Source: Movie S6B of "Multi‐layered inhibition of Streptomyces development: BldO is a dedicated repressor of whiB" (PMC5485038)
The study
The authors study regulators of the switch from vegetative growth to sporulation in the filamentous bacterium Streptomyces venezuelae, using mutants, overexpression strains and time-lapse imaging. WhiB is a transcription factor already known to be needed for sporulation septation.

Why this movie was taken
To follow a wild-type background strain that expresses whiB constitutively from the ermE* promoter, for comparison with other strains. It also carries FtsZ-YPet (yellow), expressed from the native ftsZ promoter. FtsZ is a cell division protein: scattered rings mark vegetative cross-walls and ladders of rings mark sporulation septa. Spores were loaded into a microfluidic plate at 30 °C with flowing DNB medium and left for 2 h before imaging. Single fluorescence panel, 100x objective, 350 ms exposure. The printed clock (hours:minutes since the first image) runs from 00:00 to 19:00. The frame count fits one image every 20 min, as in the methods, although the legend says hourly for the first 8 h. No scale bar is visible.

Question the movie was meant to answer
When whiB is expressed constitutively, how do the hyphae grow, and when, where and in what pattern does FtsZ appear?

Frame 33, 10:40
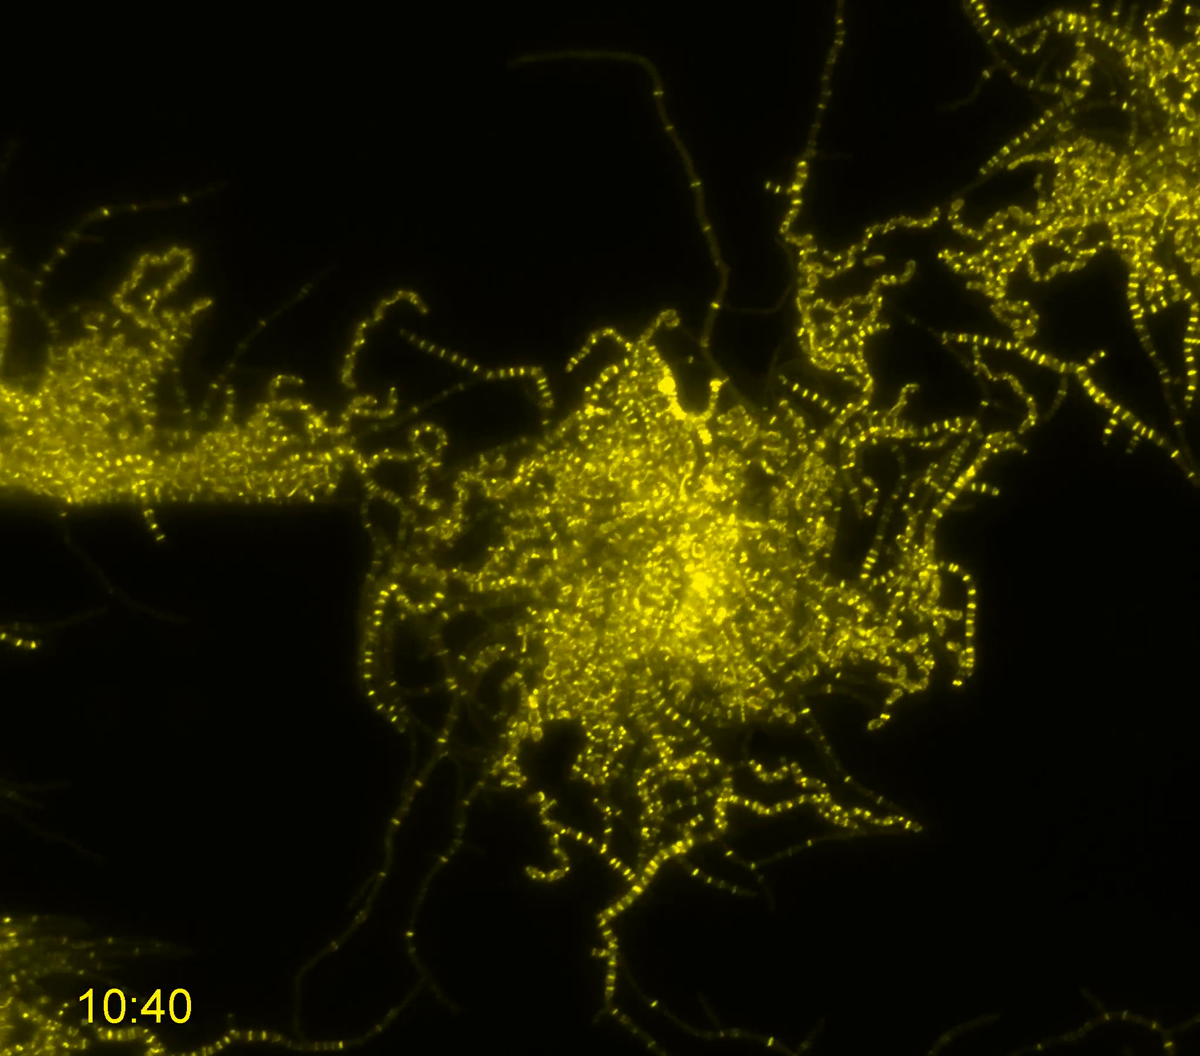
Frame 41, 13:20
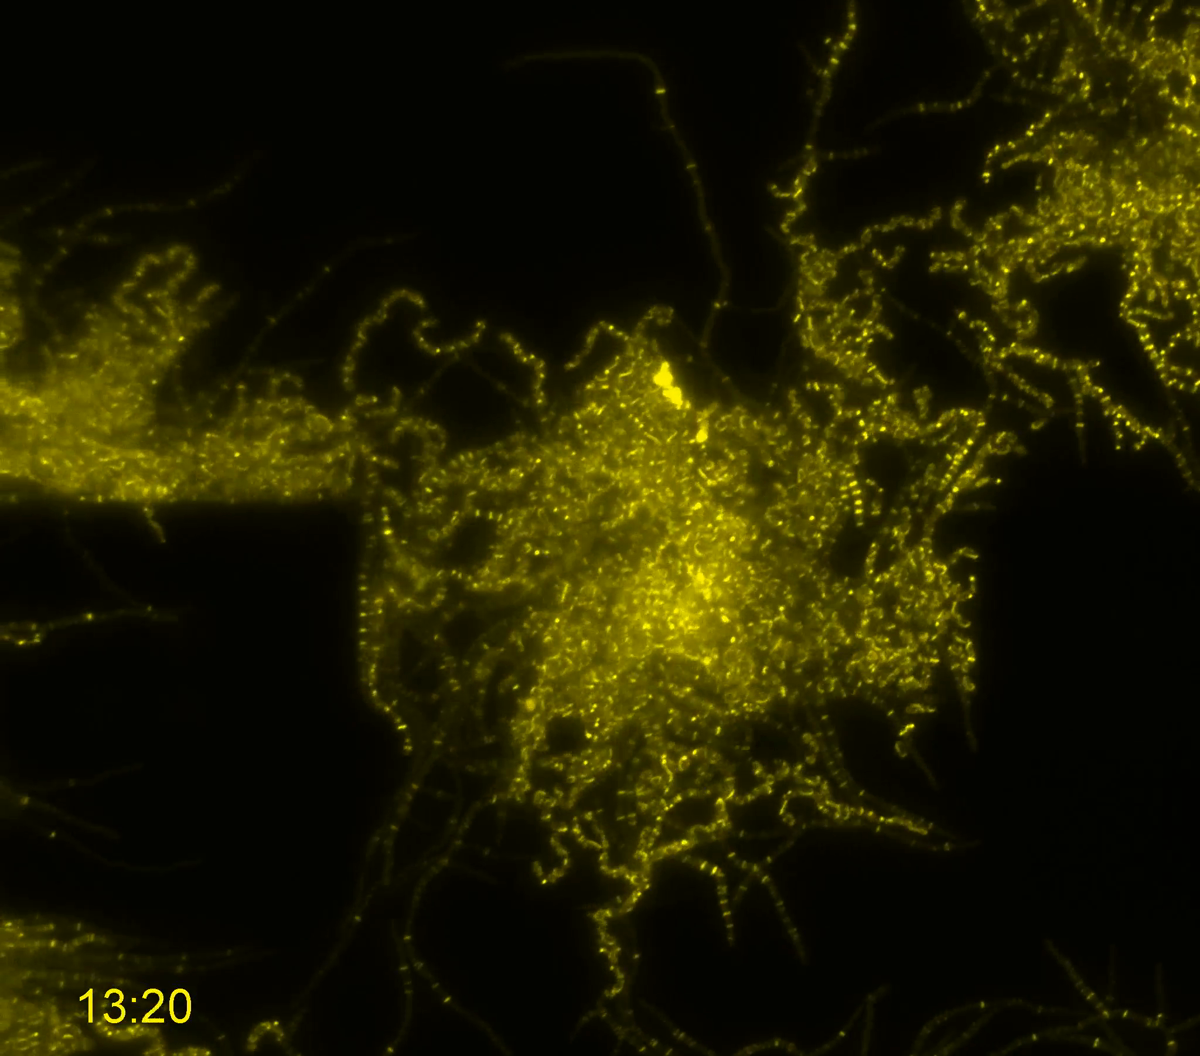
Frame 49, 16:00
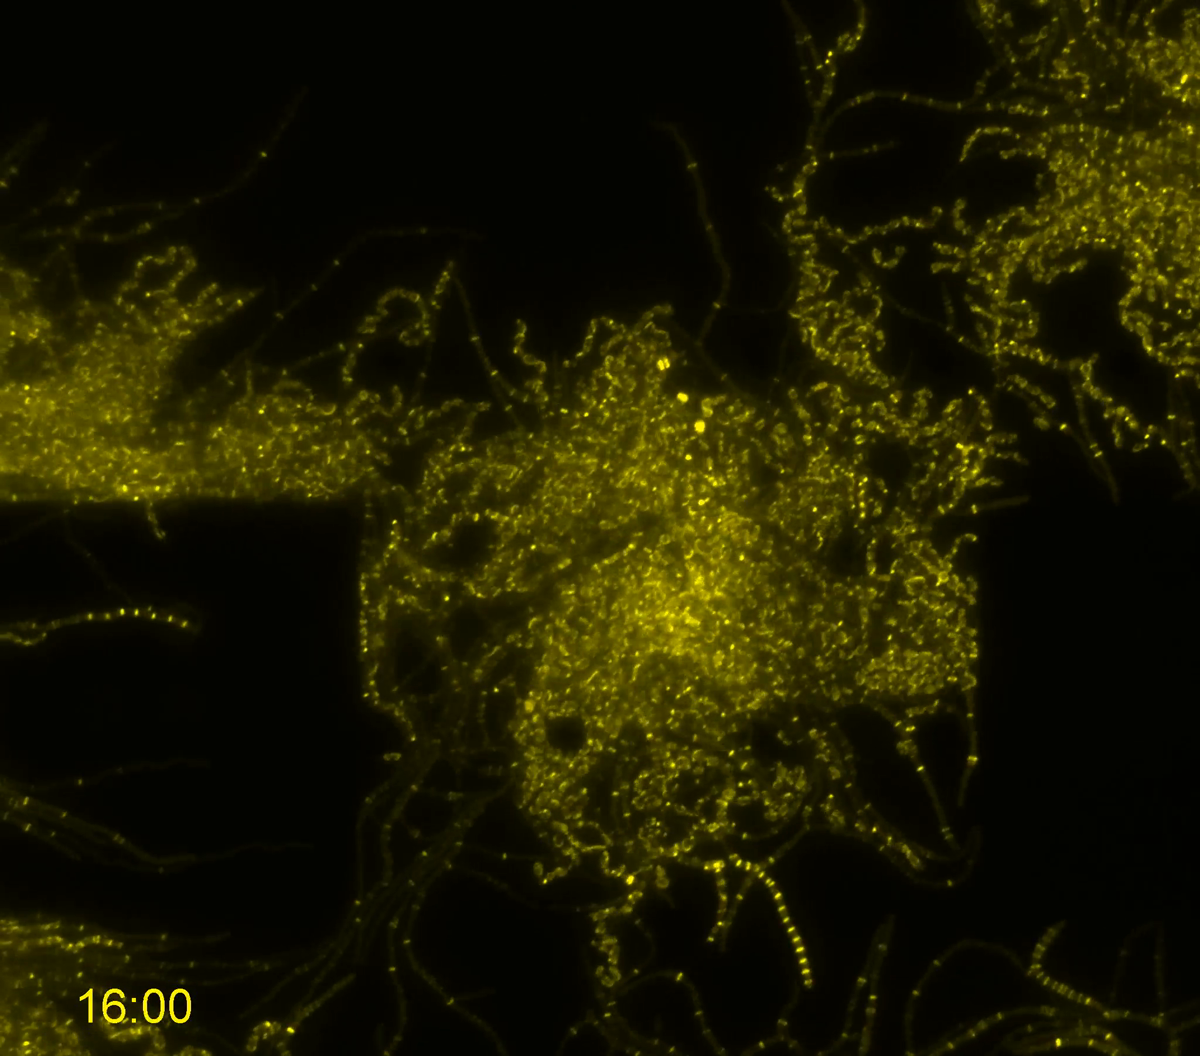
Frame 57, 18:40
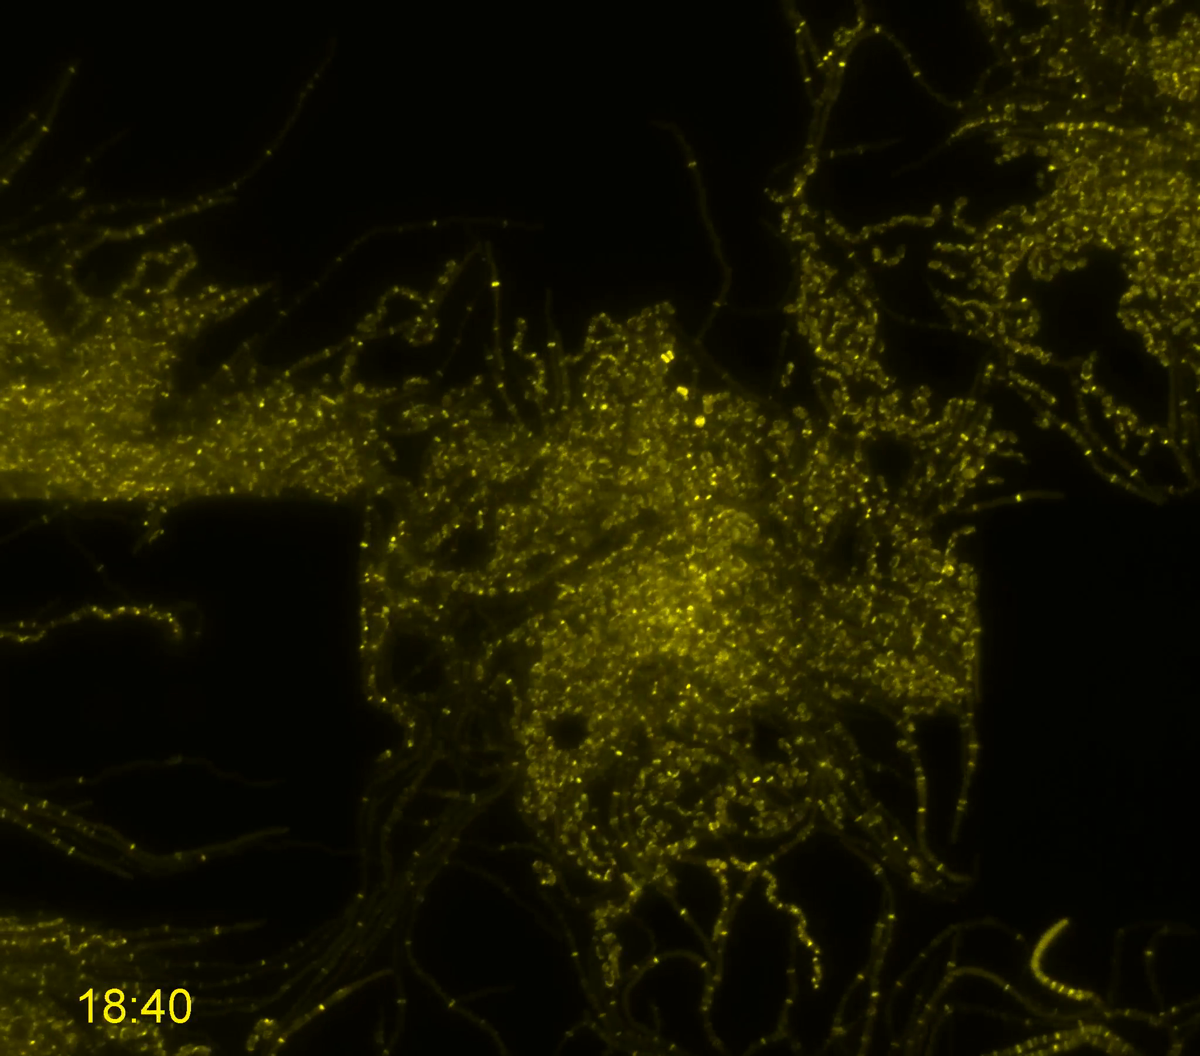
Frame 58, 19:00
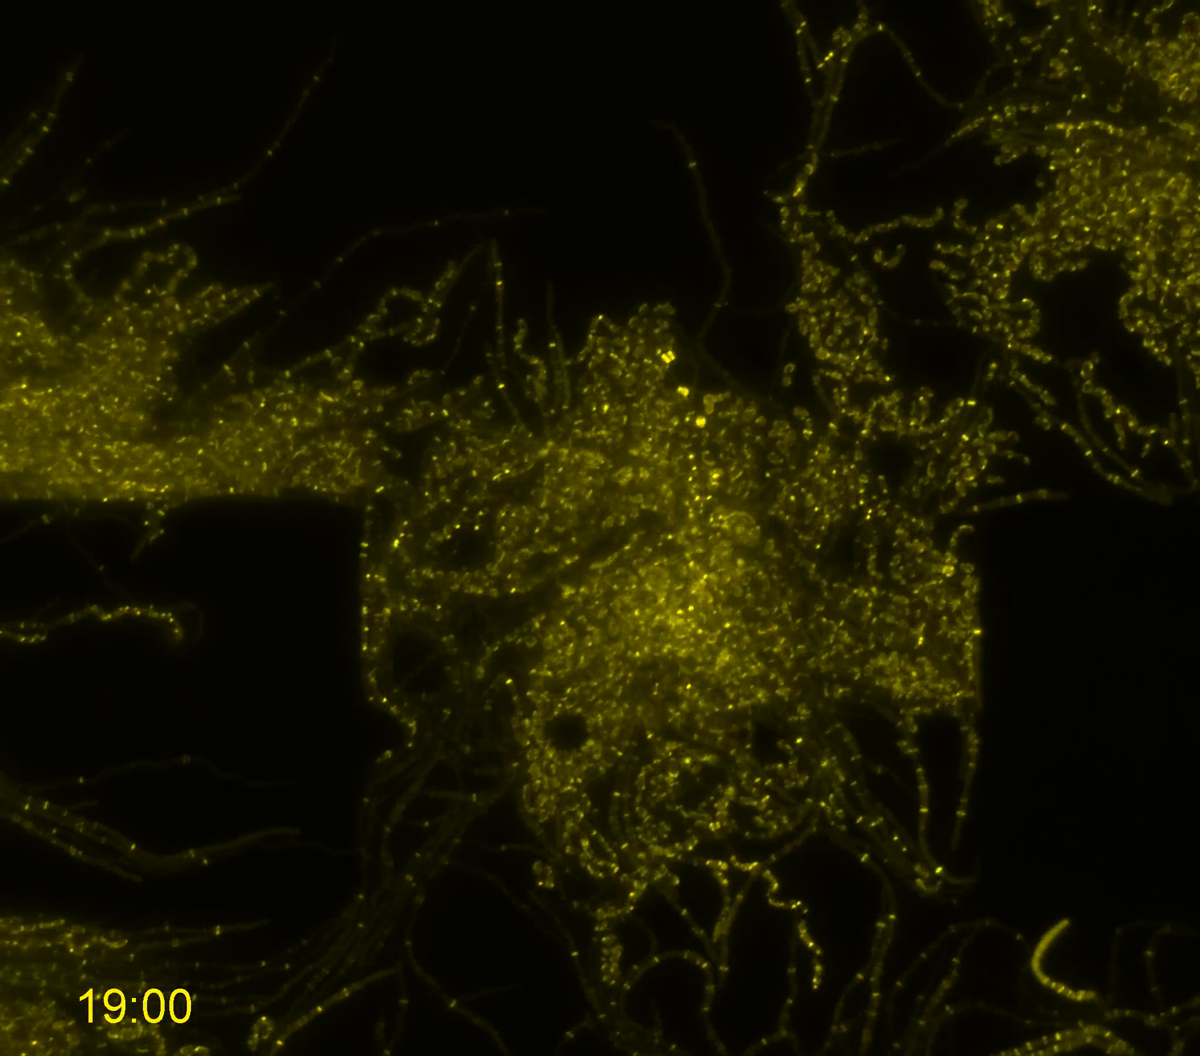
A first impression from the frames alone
Sporulation rings dissolve progressively from the outer end of an isolated hypha, without loss of FtsZ or folding. Seen: a regular ladder (16:40 to 17:40) turns into even, bright FtsZ-YPet in the outer half from 18:00, and by 19:00 bars remain only near the base. The hypha stays smooth and bright. Inference: because signal is retained, the envelope is probably still closed, so the rings have lost what assembles or anchors them. Loss of membrane potential, GTP or ring-stabilising partners could do this, and the tip-to-base order suggests a signal or failure spreading along connected cytoplasm, which would mean the septa were not closed. It is well separated, so crowding and overlap do not explain it.

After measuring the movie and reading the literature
Division rings melt into an even glow
In one bacterial filament that had laid down a neat ladder of cell-division rings, the rings in its outer half melted into an even glow within about an hour and a half while the protein stayed inside; one wild-type filament did the same and then lost its glow, but whether the first was dying is untested.

Sporulating Streptomyces hyphae lay down ladders of FtsZ rings, constrict at each, and break into spores. What cannot be tested comes first: there is no viability or septum stain, and the movie stops at 19:00, before this hypha's fate is seen.

At the lower right one whiB-expressing hypha builds a ladder by about 16:20, sharpest at 17:00. The outermost ring weakens at 17:20 and several outer rings vanish together between 18:00 and 18:20. Axial modulation in the outer half falls from 0.39 to 0.03, while mean brightness rises from 75 to 93. Width does not increase, the trace is unsaturated, and rings in neighbours stay crisp. The observation is real: FtsZ leaves the rings and stays in the hypha.

Paired DIC shows no constriction in the outer half, dark granules there from 17:40, and a tip pressed against a chamber edge. The base end bends at 18:40-19:00.

A second hypha, in the wild-type movie, goes further. Its ladder at 19:00-20:00 is a smooth bright tube at 21:00-22:00 with no loss of signal; by 23:00 83% is gone and DIC shows a faint ghost. So ladder loss with FtsZ retained was seen in 2 hyphae, and later loss of contents in 1 of the 2. It is not peculiar to whiB overexpression. How often it happens is unknown, because my automated searches failed their positive controls or crashed.

I favour physiological failure of a laddered segment (about 55%), by analogy with the wild-type hypha. Several results go against this. Signal kept rising during ring loss, the main hypha did not shorten or narrow, and its DIC relief was steady. The wild-type hypha already looked irregular at 20:00 while most rings remained, so ring loss was not the first sign. The timing also fits ordinary disassembly about 2 h after ring formation, the main rival (about 35%). Against that rival are the granules, the wild-type ghost, and one normally sporulating hypha in the same movie that kinks and separates while bars remain, compared by eye only.

The first reader's mechanism is only partly supported. A closed envelope fits. A signal spreading from the tip through open septa does not follow: the wild-type smooth zone began away from the tip. Membrane potential and GTP remain guesses.

The source paper's passages, Figure 3 and supplement do not mention it. The nearest opened papers report normal ring disassembly, and ring instability and lysis in mutants. What remains new is one complete and one unfinished sequence in hyphae without division mutations.

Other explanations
1. Ordinary end-of-sporulation Z-ring disassembly, with separation still to come or masked by the pinned tip: about 35%.
For: the timing (full ladder about 16:20, smooth 18:20) matches the published lifetime of about 2 h; rising signal and constant length suit a living cell; the base end begins to buckle at 19:00.
Against: one normally sporulating hypha in the same movie kinks and separates in DIC while bars or dots remain, and its glow ends beaded. That comparison is by eye, 1 hypha, and its modulation was not measured. Ordinary disassembly also does not account for the granules, nor for the wild-type ghost.

2. Compression or trapping at the chamber edge as trigger. This is a possible cause within either explanation and was not given a separate share. For: tip at the edge line. Against: no obvious edge contact in the wild-type case. Untested.

3. Focus loss, bleaching, saturation or overlap: under 3%. Width, rising total, unsaturated pixels and sharp neighbouring rings exclude it.

4. A specific effect of whiB overexpression: under 10%. A similar event occurs in wild type.

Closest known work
Nearest opened: PMC7968930 (SepH, eLife 2021; passages). Same: FtsZ-YPet kymographs of wild-type S. venezuelae end in disassembly and loss of defined fluorescence after constriction; lysis of large hyphal segments in the sepH mutant; it states that in a dynAB mutant already assembled rings destabilise and disassemble, giving failed septation (Schlimpert 2017, PNAS, not opened). Differs: in the passages read, no ladder loss with FtsZ retained followed by loss of contents in a wild-type hypha.

PMC8748795 (SepX, Nat Commun 2022; opened by passages). Same: wild-type rings disassemble after about 2 h; altered ring stability and frequent lysis in the sepX mutant. Differs: no single-hypha sequence of this kind in the passages read.

PMC5680176 (ftsZ-null S. venezuelae destroyed by limited damage; abstract only). PMC7118173 (FtsZ and SepF interdependence, C. glutamicum; abstract only).

Left as new: the sequence in one wild-type hypha, and a similar unfinished event in one whiB-expressing hypha. From memory, unchecked: loss of membrane potential delocalises division proteins in other bacteria.

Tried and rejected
Tests needed and not available: later frames, viability dye, septum stain, photobleaching.

A frequency was attempted and failed. Automated searches for smooth bright tubes were discarded: the first caught the clock text, the second missed both known positives. A temporal detector crashed on a library version and could not be rerun within the call limit. There is no frequency and no valid negative.

Bright V-shaped hyphae at the centre top of the main movie (09:40-14:20) were checked as another case: crowded and saturated in display, shrinking to blobs; not counted.

The first DIC crop missed the hypha because the YFP movie is cropped 144 px at the top (corrected). The wild-type trace used a fixed hand-set path and hourly frames, so its totals are approximate.

A folder 'other14' was present in /data though not opened by me; not used. Literature search covers open-access titles and abstracts only.

